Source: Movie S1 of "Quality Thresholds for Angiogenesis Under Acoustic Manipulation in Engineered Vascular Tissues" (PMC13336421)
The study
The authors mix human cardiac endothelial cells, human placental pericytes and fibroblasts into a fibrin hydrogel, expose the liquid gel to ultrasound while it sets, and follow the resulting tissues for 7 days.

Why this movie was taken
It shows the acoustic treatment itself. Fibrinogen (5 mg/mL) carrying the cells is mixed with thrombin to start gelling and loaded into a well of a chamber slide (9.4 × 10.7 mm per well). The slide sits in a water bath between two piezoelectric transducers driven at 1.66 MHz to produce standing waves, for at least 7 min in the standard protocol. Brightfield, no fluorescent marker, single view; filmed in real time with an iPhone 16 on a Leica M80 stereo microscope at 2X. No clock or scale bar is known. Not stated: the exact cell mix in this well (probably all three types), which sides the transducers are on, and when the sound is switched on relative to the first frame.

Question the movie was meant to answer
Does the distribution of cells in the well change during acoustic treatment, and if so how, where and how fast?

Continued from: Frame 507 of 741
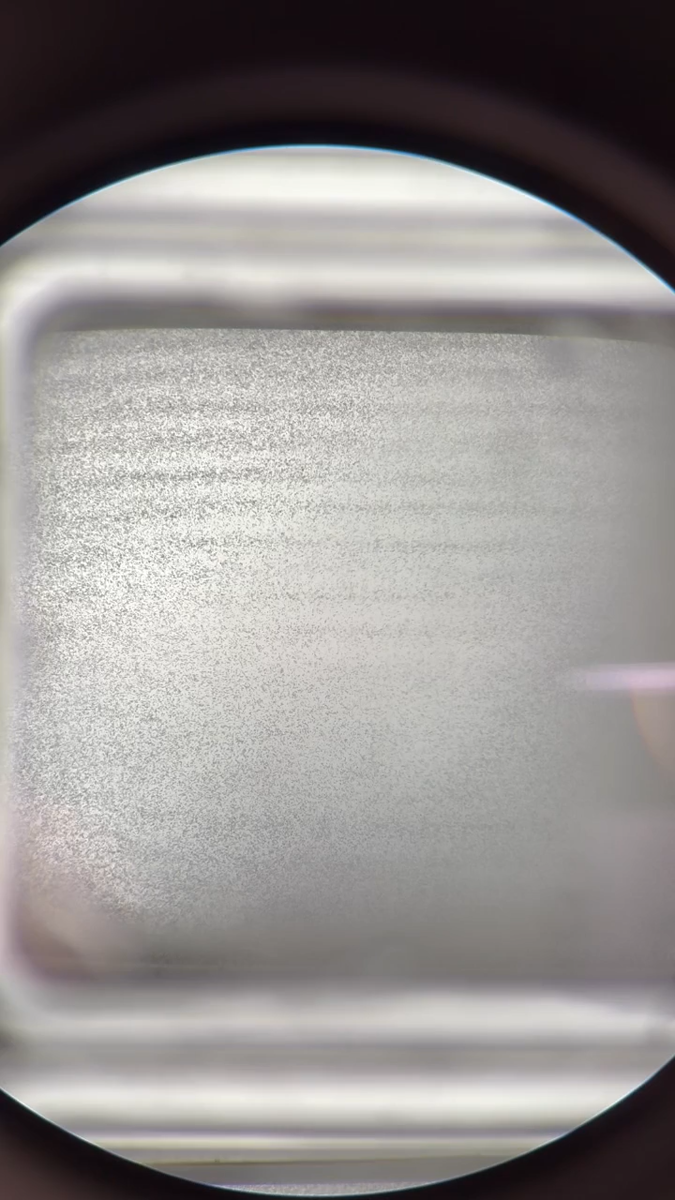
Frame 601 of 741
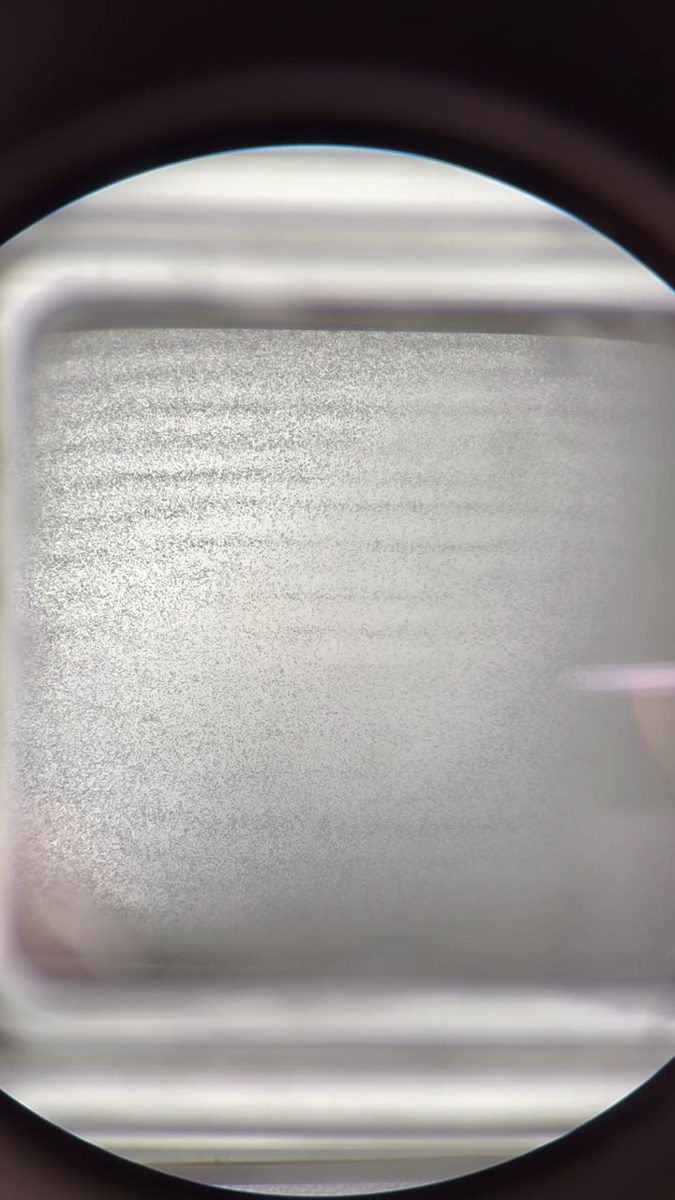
The cells are still being packed into rows, so the sound is probably still on and the fibrin around them still yields roughly 16 s after sorting began (at 30 frames per second). Over about 3 s, row contrast in the half nearest the sharply resolved long wall rises by about a fifth, a little more slowly than before, at fixed positions roughly 0.5 mm apart.

Near the visible short wall, cells form clearer rows whose ends curve away from that long wall by roughly 0.15 mm. Cells probably trace curved nodes where reflections distort the field. They also continue to drift along the rows toward the middle at about 8 µm/s. The rows themselves do not travel, so this slow flow is not what makes them, although it could feed cells along them.

The rows remain broad and grainy, with many cells between them. Cells stacked through the gel's depth may also blur them. Tighter packing brings cells closer together, which could ease later contacts if fibrin fixes them here, but no joining is visible. The opposite half shows faint rows of much lower contrast.

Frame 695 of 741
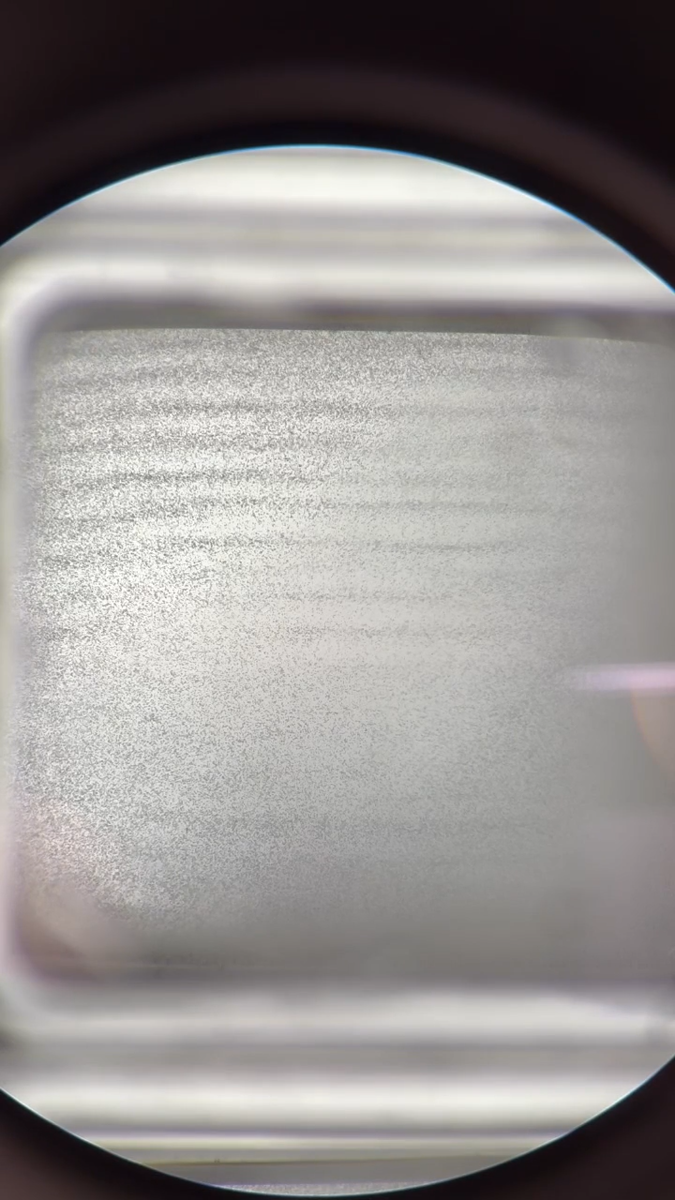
The cells are still tightening into rows at nearly the pace of the preceding seconds: over about 3 s (at 30 frames per second), row contrast in the half nearest the sharply resolved long wall rises by about a sixth, gradually and without the rows changing place. Sound is therefore probably still on and fibrin still yielding about 19 s after sorting began. In another fibrin system a patterned gel formed within 10 s (PMC9570200); here cells near the visible short wall still drift toward the middle at about 8–9 µm/s, so this gel has not locked them in.

The pace is below that of several seconds earlier. Some slowing would be expected even in liquid: force falls as cells approach a node, crowded cells hinder one another, and cells starting near antinodes leave late. Stiffening fibrin could add to this, but the movie cannot separate these causes.

Cells nearer the well's middle also form thin, sparse rows, and two or so faint ones are visible toward the opposite wall, so the standing wave probably reaches there too. A strip between these groups shows little order although its cells are resolved, which hints at a weaker field there. The rows remain loose bands of separate cells, so this is positioning by sound, not yet tissue formation.

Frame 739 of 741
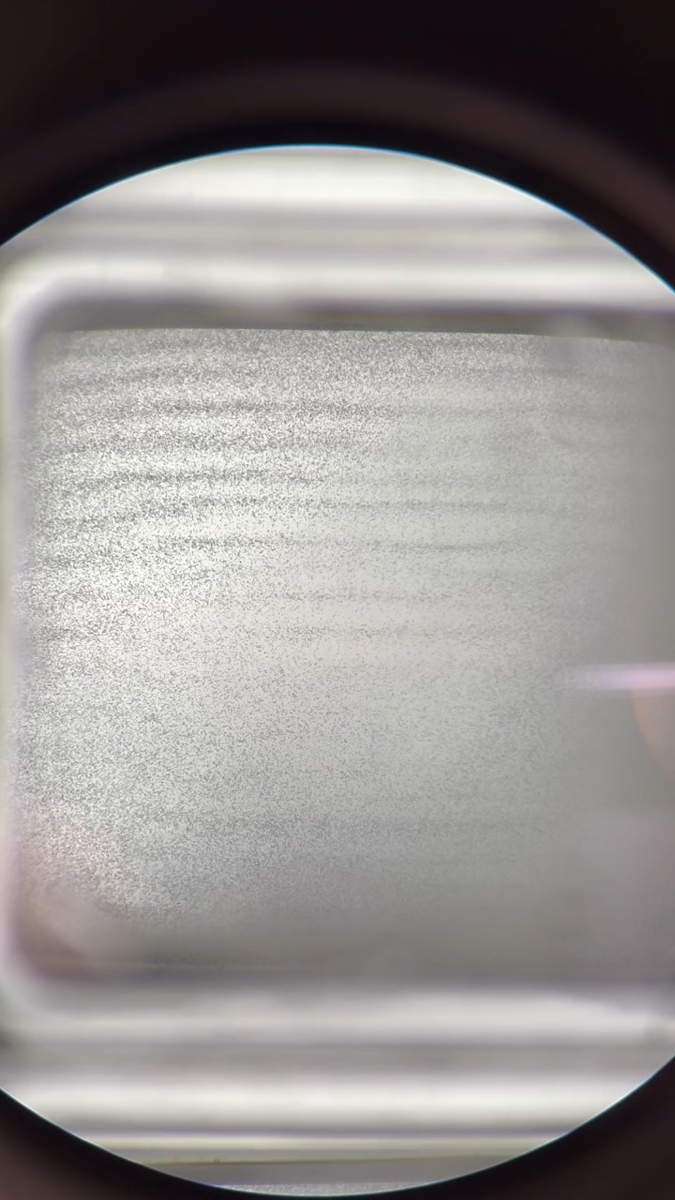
The cells are still closing in on their rows, though the gain over about 1.5 s (at 30 frames per second) is only a few per cent in contrast and hard to see by eye. In the half nearest the sharply resolved long wall, the rows keep their positions and curved ends, and cells on their flanks still approach at a little over 1 µm/s on average. That suggests sound still on rather than a pattern merely left behind. Cells near the visible short wall still drift inward at up to about 10 µm/s, so fibrin there has not yet set firmly. The slower approach fits weaker force near nodes, crowding or gradual stiffening.

The faint rows toward the opposite long wall stay in place, which supports the idea that the standing wave reaches that half too.

Overall, cells went from dispersed to loose, fixed rows within roughly 21 s, most clearly in one half of the well, and many remain between rows. At a few micrometres per second, a cell starting far from a node would need about a minute or more to reach it, well within the standard treatment of at least 7 min if the fibrin stays fluid long enough. The movie ends before showing whether sorting would continue or whether fibrin preserves this pattern. No cell joining or vessel formation is visible.

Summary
Human cells, probably endothelial cells, pericytes and fibroblasts, are suspended in fibrinogen that thrombin is turning into fibrin. Until the fibres hold them, sound can push cells passively toward pressure nodes.

Times assume 30 frames per second. For about 4 s the cells stayed dispersed, probably with the sound off, apart from a slow creep toward the middle of the well. Order parallel to the long walls then began to grow (near frame 120) and was visible as faint rows by frame 283, about 9 s. The rows strengthened in place to the end, about 0.48 mm apart, near the expected 0.45 mm. That fits acoustic sorting to fixed nodes. Cells approached rows at about 2 µm/s on average, the fastest near 4–6 µm/s, far quicker than crawling.

Contrast rose more slowly in the last seconds (frames 695–739) but had not stopped. Weaker force near nodes, crowding or stiffening fibrin could each explain the slowing; cells still moving argue against sound off or a fully set gel. At the end (about 25 s) the cells form loose bands, with many still between them and no visible joining.

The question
Yes: the cells go from dispersed to parallel rows. Frames 1–95 show no pattern, order is measurable but barely visible by frame 189, faint rows are visible at frame 283, and they strengthen through frames 413–739. Sorting continues for about 21 s. It is clearest in the half nearest the sharply resolved long wall; the opposite half gains only a few faint rows, where visibility is poorer. A strip between them shows little order.

The movie answers clearly that distribution changes, and partly where and how fast. Sound onset is unmarked and only inferred, there is no unexposed control, and the speeds are averages over overlapping cells. It ends long before 7 min, so the final pattern and its retention by fibrin are not shown.

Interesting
1. Cells sort unevenly across the well. A weaker field in the middle and the opposite half could give one gel two tissue architectures, and perhaps uneven vessel growth. Confidence is moderate for uneven rows, low for a weaker field, because visibility differs. Test: image both halves evenly, rotate the slide, map pressure with a hydrophone, and compare vessels by region at day 7.

2. Many cells remain between rows after about 21 s. At the measured speed most have had time to move only tens of micrometres, so slow transport alone can explain this, and the race between sorting and gelation would decide the final pattern. Size-dependent sorting could also partly separate the cell types, but that is a guess. Confidence is high for the stragglers, moderate for slow transport, low for cell type. Test: label each type, track cells for the full 7 min, and vary sound pressure and thrombin.

3. Cells near the visible short wall and on the opposite side drift toward the middle at about 5–10 µm/s, while row ends near that short wall curve. The drift begins before the rows, so sound is not its only cause; loading flow or convection is likely. It could move cells along rows and change density at the edges. Confidence is moderate to high for drift and curvature, low for their causes. Test: film beads in the same well with sound off and on, and compare vessel density and orientation at edge and centre.

